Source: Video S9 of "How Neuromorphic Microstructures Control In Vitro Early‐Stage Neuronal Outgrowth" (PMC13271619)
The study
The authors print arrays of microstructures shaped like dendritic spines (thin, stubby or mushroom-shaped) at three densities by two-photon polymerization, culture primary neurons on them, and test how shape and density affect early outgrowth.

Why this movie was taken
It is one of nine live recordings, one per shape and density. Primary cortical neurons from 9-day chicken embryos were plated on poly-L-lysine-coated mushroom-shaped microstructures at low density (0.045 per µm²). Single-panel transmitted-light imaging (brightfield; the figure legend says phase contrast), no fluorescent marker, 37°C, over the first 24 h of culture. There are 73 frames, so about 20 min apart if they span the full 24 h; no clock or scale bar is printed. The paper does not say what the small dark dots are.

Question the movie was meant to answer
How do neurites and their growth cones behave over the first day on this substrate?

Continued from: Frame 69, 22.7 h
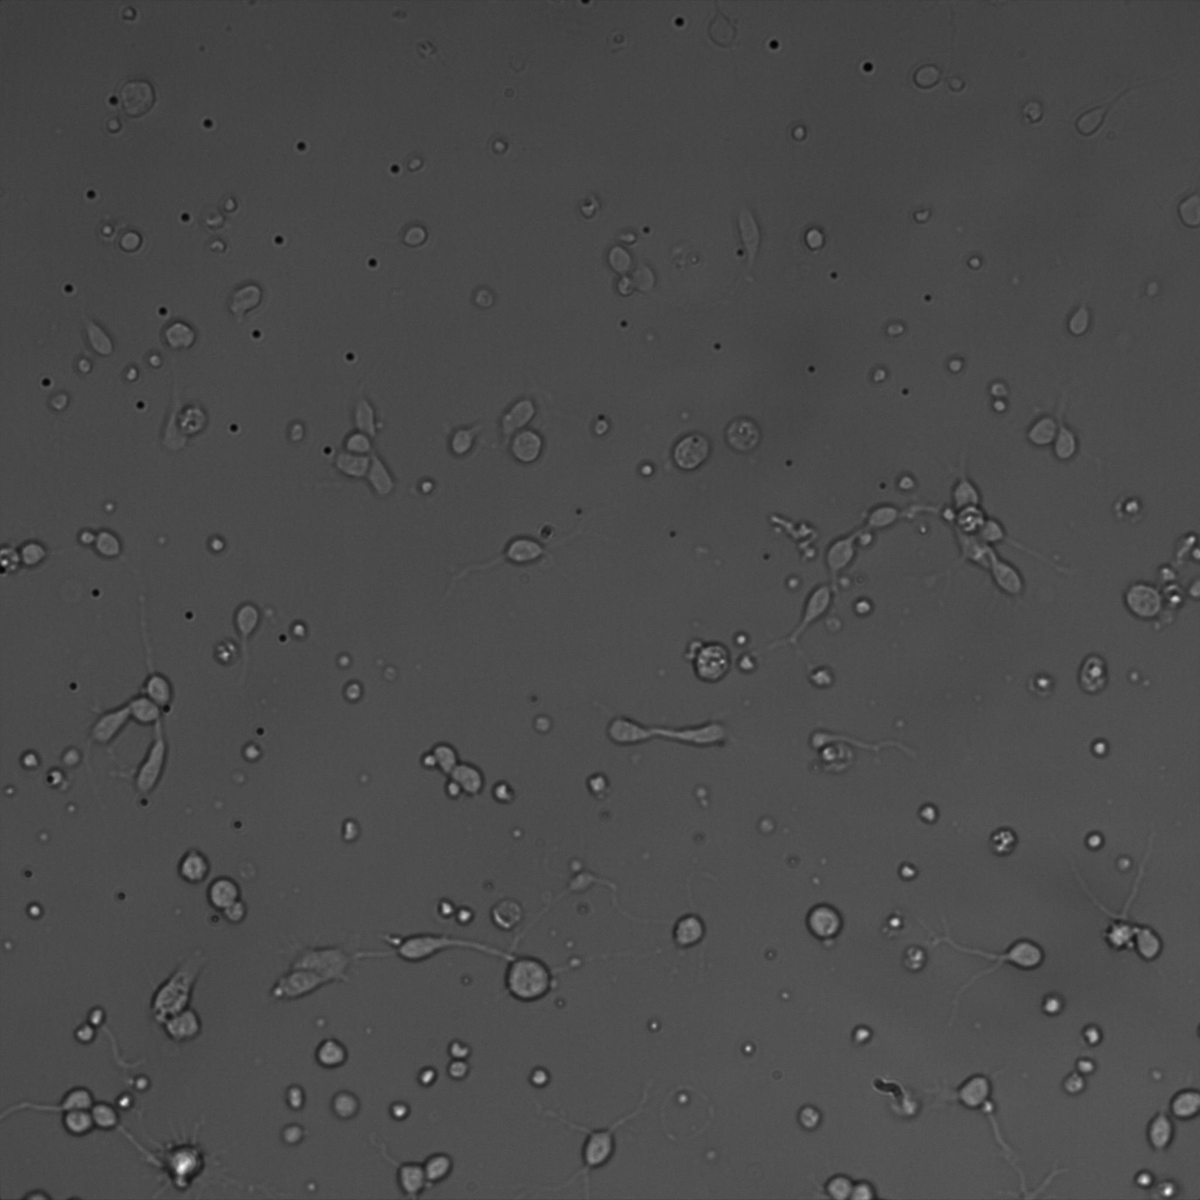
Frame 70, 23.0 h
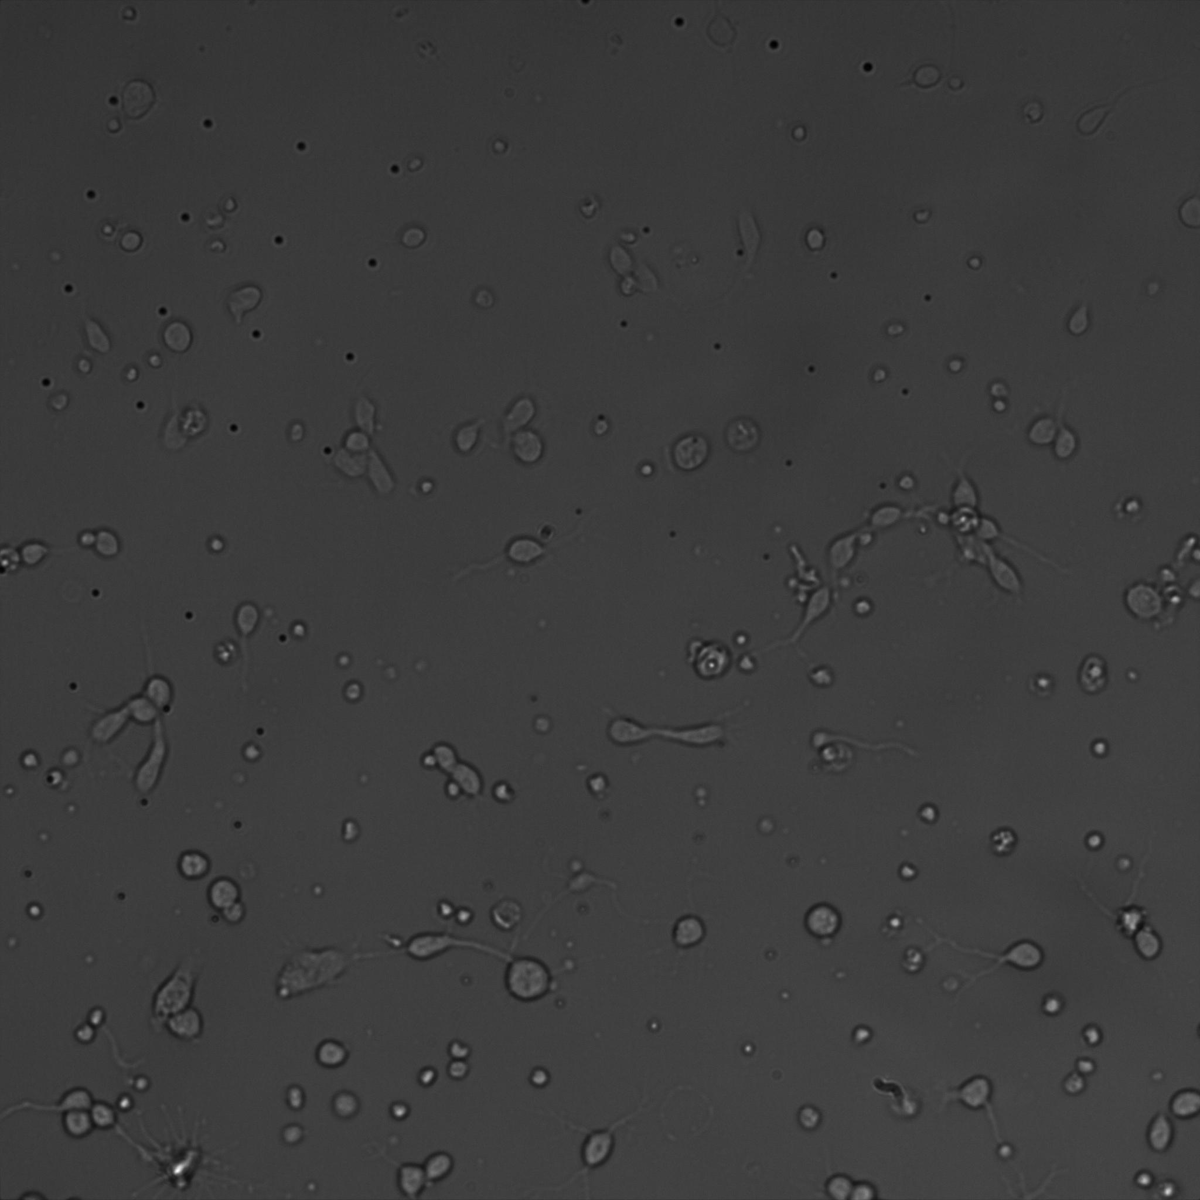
The neurons are mainly shifting along existing links, with some fresh probing. The soma left of the multipolar neuron keeps sliding toward it, continuing a steady advance, while its thin bridge to the granular mass of old partners stays attached. This fits sustained pull along the thicker link. The multipolar neuron's right arm now has a clear gap before its neighbour, so one of its early contacts is no longer continuous.

Growth continues nearby: the left-hand chain's left cell sends a fine process outward, and the middle pair's right cell extends a fresh outward process. The chain's strand to its round neighbour is faint at its upper end but still visible below, so I would not call it released. The branched lower-right neuron keeps both main arms.

The bottom-left soma shrinks further, exposing many long radiating fibres, probably adhesion-anchored membrane left by its retreat; this favours decline over transient contraction.

At lower right, the granular body pivots from beside its neuron to the side facing the outer strand, consistent with a body held between tethers. No dot-guided turning is resolved.

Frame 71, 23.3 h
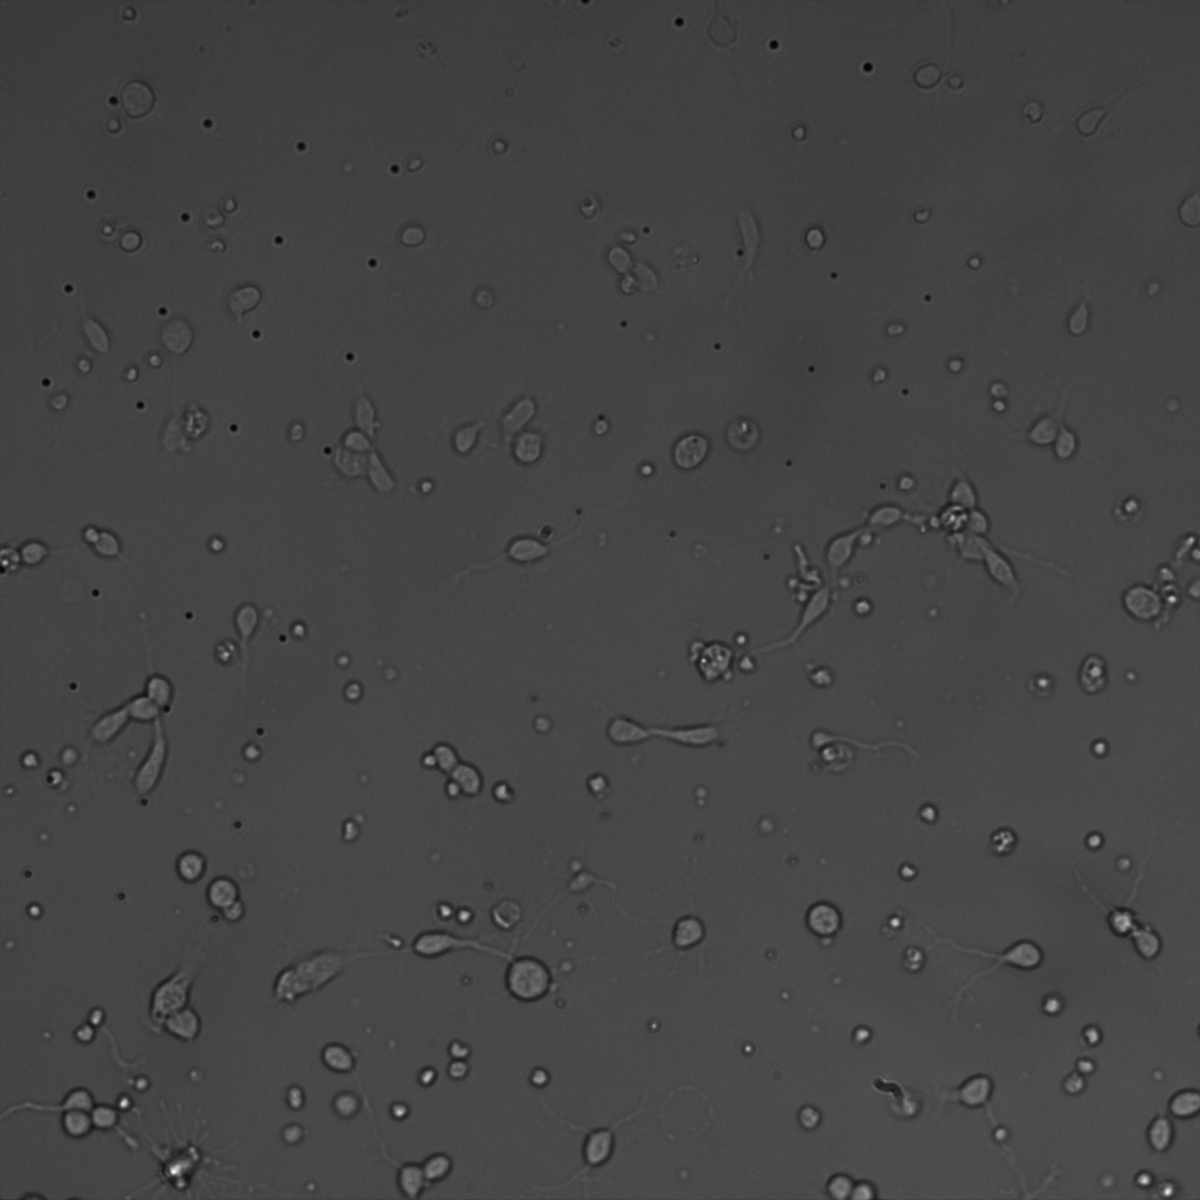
The neurons change little overall, with small shifts along existing links. The soma left of the multipolar neuron moves another step toward it, and its bridge to the granular cell thins where it leaves that cell, as expected if the link is being stretched; it remains traceable. The multipolar neuron's right arm still has its gap, while the neighbour keeps its finer strand toward the small tapered cell.

A round cell near the bottom becomes oval and points toward the small bottom pair, now joined to it by a fine strand. At left, the strand from the chain toward its round neighbour remains faint but present, so that contact seems stable. The branched lower-right neuron keeps both main arms, while the pair beneath the right-hand cluster loses a side branch. The granular cell left of the multipolar neuron narrows, favouring contraction or decline.

A vacuolated body near the middle turns granular, probably lysing. The tethered granular body stays close to where it had pivoted, so no new pull on it is evident. No dot-guided turning is resolved.

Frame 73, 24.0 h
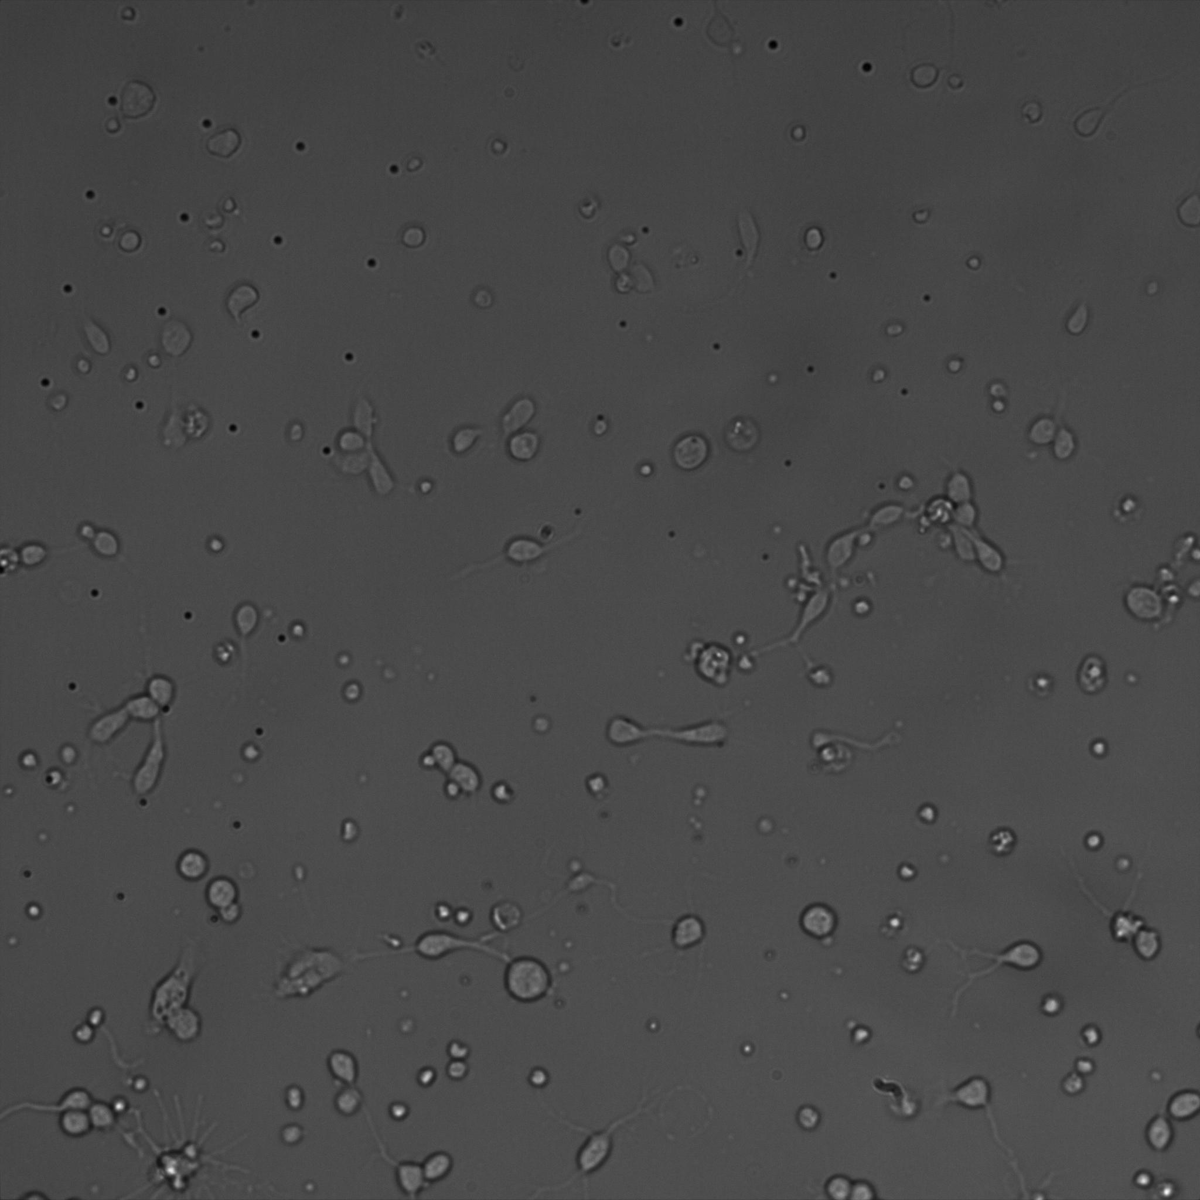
The neurons end the first day still rerouting and tightening contacts. By 23.7 h the small tapered cell's left process leaves the multipolar soma's side and ends in a thickened tip beside the neurite of the soma that has been sliding toward the multipolar neuron. It probably detached and swung or slid along that neurite, while its right process still extends toward the round soma beyond. The bridge from the granular cell to the sliding soma stays in place and that soma almost stops, suggesting a new balance of pull. The granular cell's ragged rear edge still suggests retraction.

The right-hand cluster compacts, mostly after 23.7 h, as its outer cell draws inward and loses most of its long process, consistent with contraction beating adhesion. The oval cell near the bottom moves down against the round body below it. The bottom bipolar soma lengthens in line with its neurites.

A cell appears alone in the upper left, so late settling continues. No dot-guided turning is resolved here, leaving topographic guidance unproven.

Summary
Dissociated chick forebrain neurons rebuild processes on an adhesive polycation, where outgrowth, adhesion and contractile tension compete. At 0 h most somata were round and a few had neurites. By 2.7 h neighbours had made apparent bridges, and by 5.7 h short chains. Processes kept being gained, forked and withdrawn, with brief sprouting near 16.0 h and withdrawal by 16.7 h. Actin-led probing before microtubule support probably explains this turnover.

Some contacts seemed to bear load. Somata closed up in steps, at 10.3–10.7 h and 11.3–11.7 h in one chain and after 13.0 h in another; the first chain later relaxed, and after about 21.3 h its right soma slid toward the large multipolar neuron instead. The middle pair kept its outer ends within about a tenth of their first separation. A newcomer helped join two right-hand groups by 22.7 h. Cells still sprouted or settled late: a teardrop-shaped neuron became bipolar by 15.7 h. Others declined. The large multipolar neuron lost most of its arms between about 17 and 23 h, and the large bottom-left soma collapsed after 22.0 h. The culture ended as small, shifting groups, without a field-wide network.

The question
Partly. Neurites grew early but asynchronously, forked, retracted and often regrew (2.7, 8.7, 15.7 and 16.0 h), and several made lasting contacts, such as the middle pair's from 2.7 h to 24.0 h. Thickness did not guarantee survival: the hooked cell's process was a stub by 16.3 h and gone by 16.7 h. Growth cone behaviour is mostly inferred from forks and advancing tips, because their fine structure is barely resolved and frames are about 20 min apart.

The movie does not show what the mushrooms do. One tip barely advanced beside a dot for about 2 h, then forked and passed it, but a single case could be coincidence, and no dot-guided turning was resolved. The dots look too sparse to be every structure, and no finer array is resolved here, although one is obvious in the paper's high-density mushroom movie. The file's identity and density label are uncertain, and no flat control is shown.

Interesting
First, a granular, probably dying body met the lower-right neuron's neurite by 8.3 h, was drawn to its soma (12.3–15.3 h) and later swung around it without net retreat. It may be caught between opposing tethers. Confidence is moderate; laser-cut either strand, or inhibit myosin II, and measure recoil.

Second, somata closed up stepwise in some chains, while the middle pair stayed anchored for over 21 h, narrowing its gap only as one soma stretched inward. Differences in soma adhesion could set which contacts compact. Confidence is high for the behaviour, low for the cause; combine traction force microscopy with graded poly-L-lysine and live adhesion markers.

Third, the bottom-left soma collapsed onto radiating fibres despite its thick process and cluster link, so spreading and contact did not ensure survival. Decline is likely, but its trigger and even its cell type are unknown. Follow caspase activity, membrane integrity and calcium, with neuronal and glial markers and a low-light control for phototoxicity.

